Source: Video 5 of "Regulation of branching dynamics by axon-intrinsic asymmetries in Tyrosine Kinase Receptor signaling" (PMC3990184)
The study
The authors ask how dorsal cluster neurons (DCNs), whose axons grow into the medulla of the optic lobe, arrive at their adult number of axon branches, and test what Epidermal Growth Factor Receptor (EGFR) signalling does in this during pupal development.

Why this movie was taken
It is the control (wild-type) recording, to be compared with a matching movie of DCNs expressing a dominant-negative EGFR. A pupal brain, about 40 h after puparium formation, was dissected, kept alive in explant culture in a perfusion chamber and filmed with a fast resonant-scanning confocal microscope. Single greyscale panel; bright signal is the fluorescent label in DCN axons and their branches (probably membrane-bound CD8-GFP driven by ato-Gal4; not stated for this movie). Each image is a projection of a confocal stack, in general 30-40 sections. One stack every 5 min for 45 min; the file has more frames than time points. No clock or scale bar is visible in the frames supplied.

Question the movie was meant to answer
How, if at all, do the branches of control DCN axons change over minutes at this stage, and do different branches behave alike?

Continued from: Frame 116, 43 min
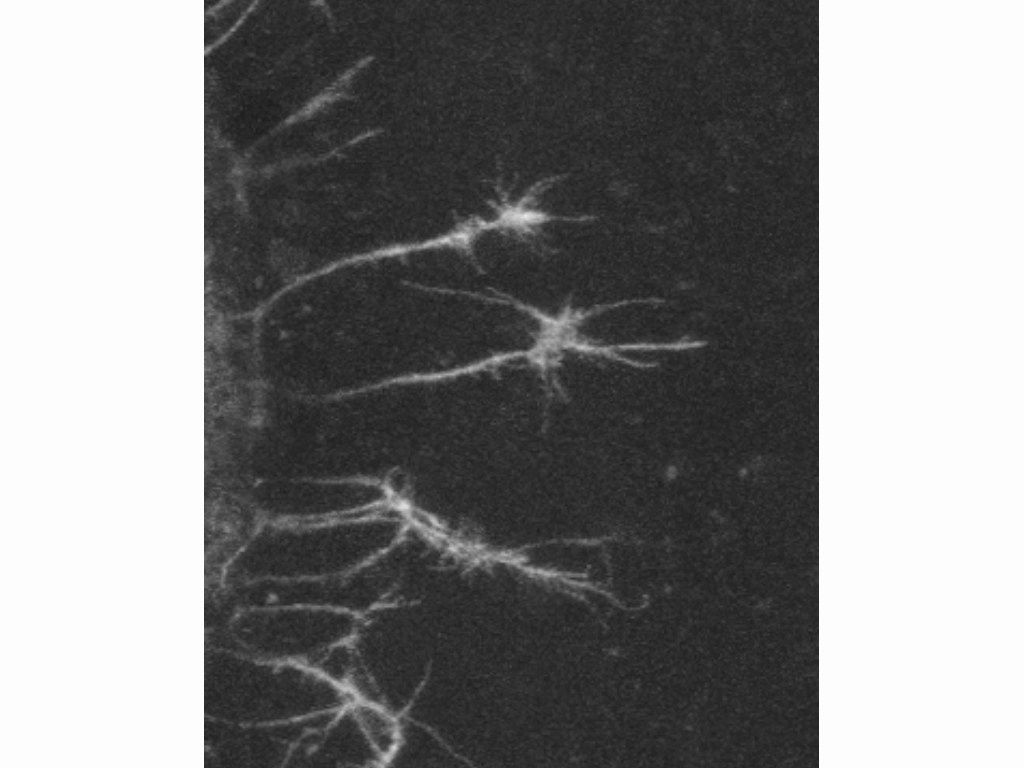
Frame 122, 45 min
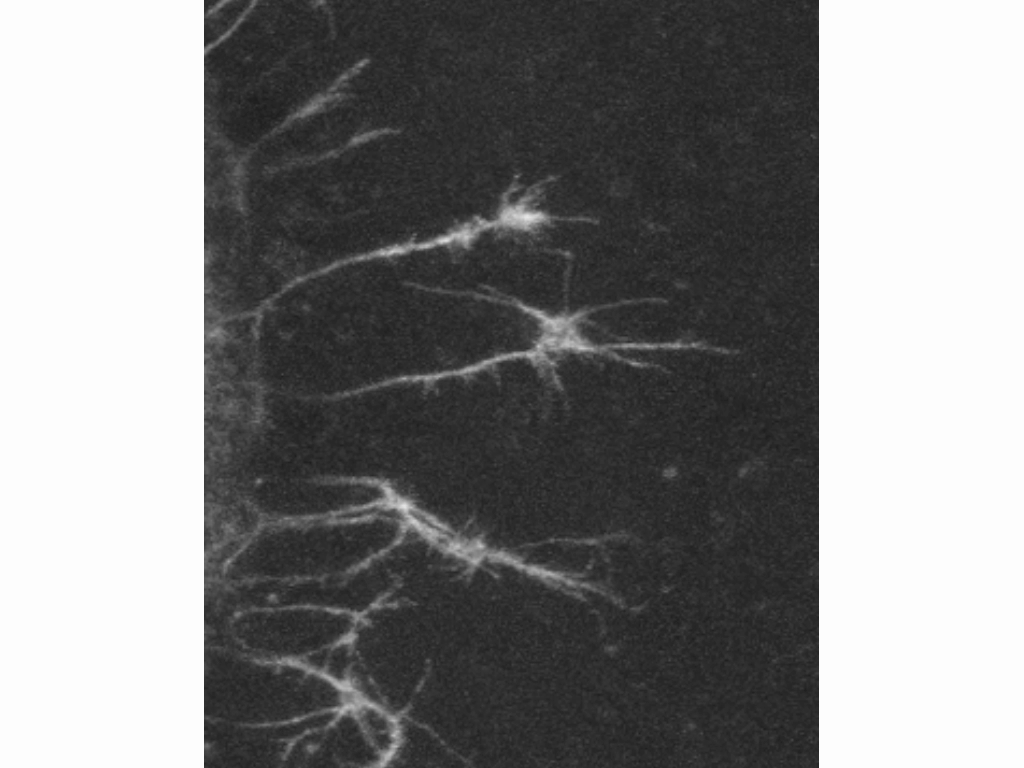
The axons end the recording still exploring, with no sign of settling into a final branch pattern. The crowned axon has again raised a tall, thin process where one was lost by 43 min, so that site may favour protrusion. Its end meets a thin strand running from the tuft's underside, giving the same right-angled figure as at 20 min. That one later resolved into two processes, so the strand is probably the tuft's own lower filopodium; contact is unproven. The middle branch has sent a thin tip well ahead of its thicker shaft, probably by actin assembly, the lower one has regained a little length, and fine spikes have reappeared along the axon shaft. The upper and backward branches change little.

The tuft has withdrawn its proximal process toward the crown but kept its forward filopodium. The fascicle has lost its proximal hook, while its long side branch has lengthened slightly.

Control axons therefore combine rapid turnover of fine processes with a few durable branches whose tips remain active. The balance in this sample leans toward loss: the crown's upper forward branch ends about a third shorter than it began and the lower one about two-fifths shorter, while the middle one is unchanged. Which branches reach adulthood, and whether EGFR signalling sets these differences, requires longer recordings and the matching movie.

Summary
Dorsal cluster neuron axons explore by repeatedly extending and withdrawing fine processes from a few longer-lived branches. Actin probably drives the fast protrusions and microtubules may steady the durable shafts, but neither is labelled. By 5 min, sister branches of the crowned axon already moved in opposite directions. Its upper forward branch regrew after retracting (7, 16 and 20 min), and its lower one recovered at 25 and 32 min; both then stayed short, ending about a third and two-fifths shorter than at the start. The middle branch kept a stable shaft with a labile tip. The backward branch lengthened until 18-23 min, drew back a little and held from 29 min. Many new processes failed quickly, including the fascicle's hook (14-18 min), whereas the fascicle's long side branch lasted throughout and the tuft's thin lower filopodium lasted from 9 to about 36 min. Apparent contacts between neighbours were brief and unproven. The tuft ended with fewer filopodia, even allowing for slight label fading. Times are uncertain: the file holds 20 different images, which at one every 5 min would span 95 min rather than 45. The first is only displayed for longer, so the step to 5 min is probably no longer than the others.

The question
Yes: control branches change from one image to the next, and they do not behave alike. Some extend and retract repeatedly (the crown's upper and lower forward branches), some appear and vanish (14-18 and 41-43 min), and some persist with modest changes (the fascicle's side branch, 0-45 min). Opposite movements at 5 and 25 min show differences within one axon. Photoreceptor R7 growth cones in the same brain region also have many transient filopodia (under 8 min) and few stable ones (over 60 min) (PMC4728134). The movie answers both parts clearly, though from few axons in a projection of one explant. It answers only partly how adult branch number arises: these axons show no net addition and some net loss, which fits selection from transient branches, but no adult outcome is seen and loss could partly reflect the explant or depth. EGFR's role cannot be judged without the matching movie.

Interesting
1. *A branch that seems to become stable.* The crown's backward branch grew beside its neighbour's shaft until about 20 min, then kept its length within a few per cent from 29 min while its sisters moved. Adhesion or microtubule entry may have secured it. The change is fairly certain, the cause a guess. Test: image microtubules with the membrane label, and ablate the neighbour.

2. *A thin process that persists.* A fine process hanging from the distal part of the fascicle's side branch can be traced in every image, though weakly at 16 and 27-29 min, so thinness need not mean transience. It may be anchored to a target or another branch. Confidence is moderate, as crossing strands or replacement are possible. Test: sparse labelling, faster three-dimensional imaging and adhesion or synaptic markers.

3. *Recurrent protrusion sites.* An upright process rose from nearly the same place on the crown at 5, 20-23, 41 and 45 min, and was absent between. The fascicle's proximal bend made hooks at 14-18 and 36-43 min, and the tuft's proximal cluster reached toward the crown at 23, 29, 34 and 43 min. Lasting actin-nucleating or signalling patches could explain this. Confidence is moderate, since chance and shifts in depth are not excluded. Test: map births against random placement while imaging actin and EGFR activity.

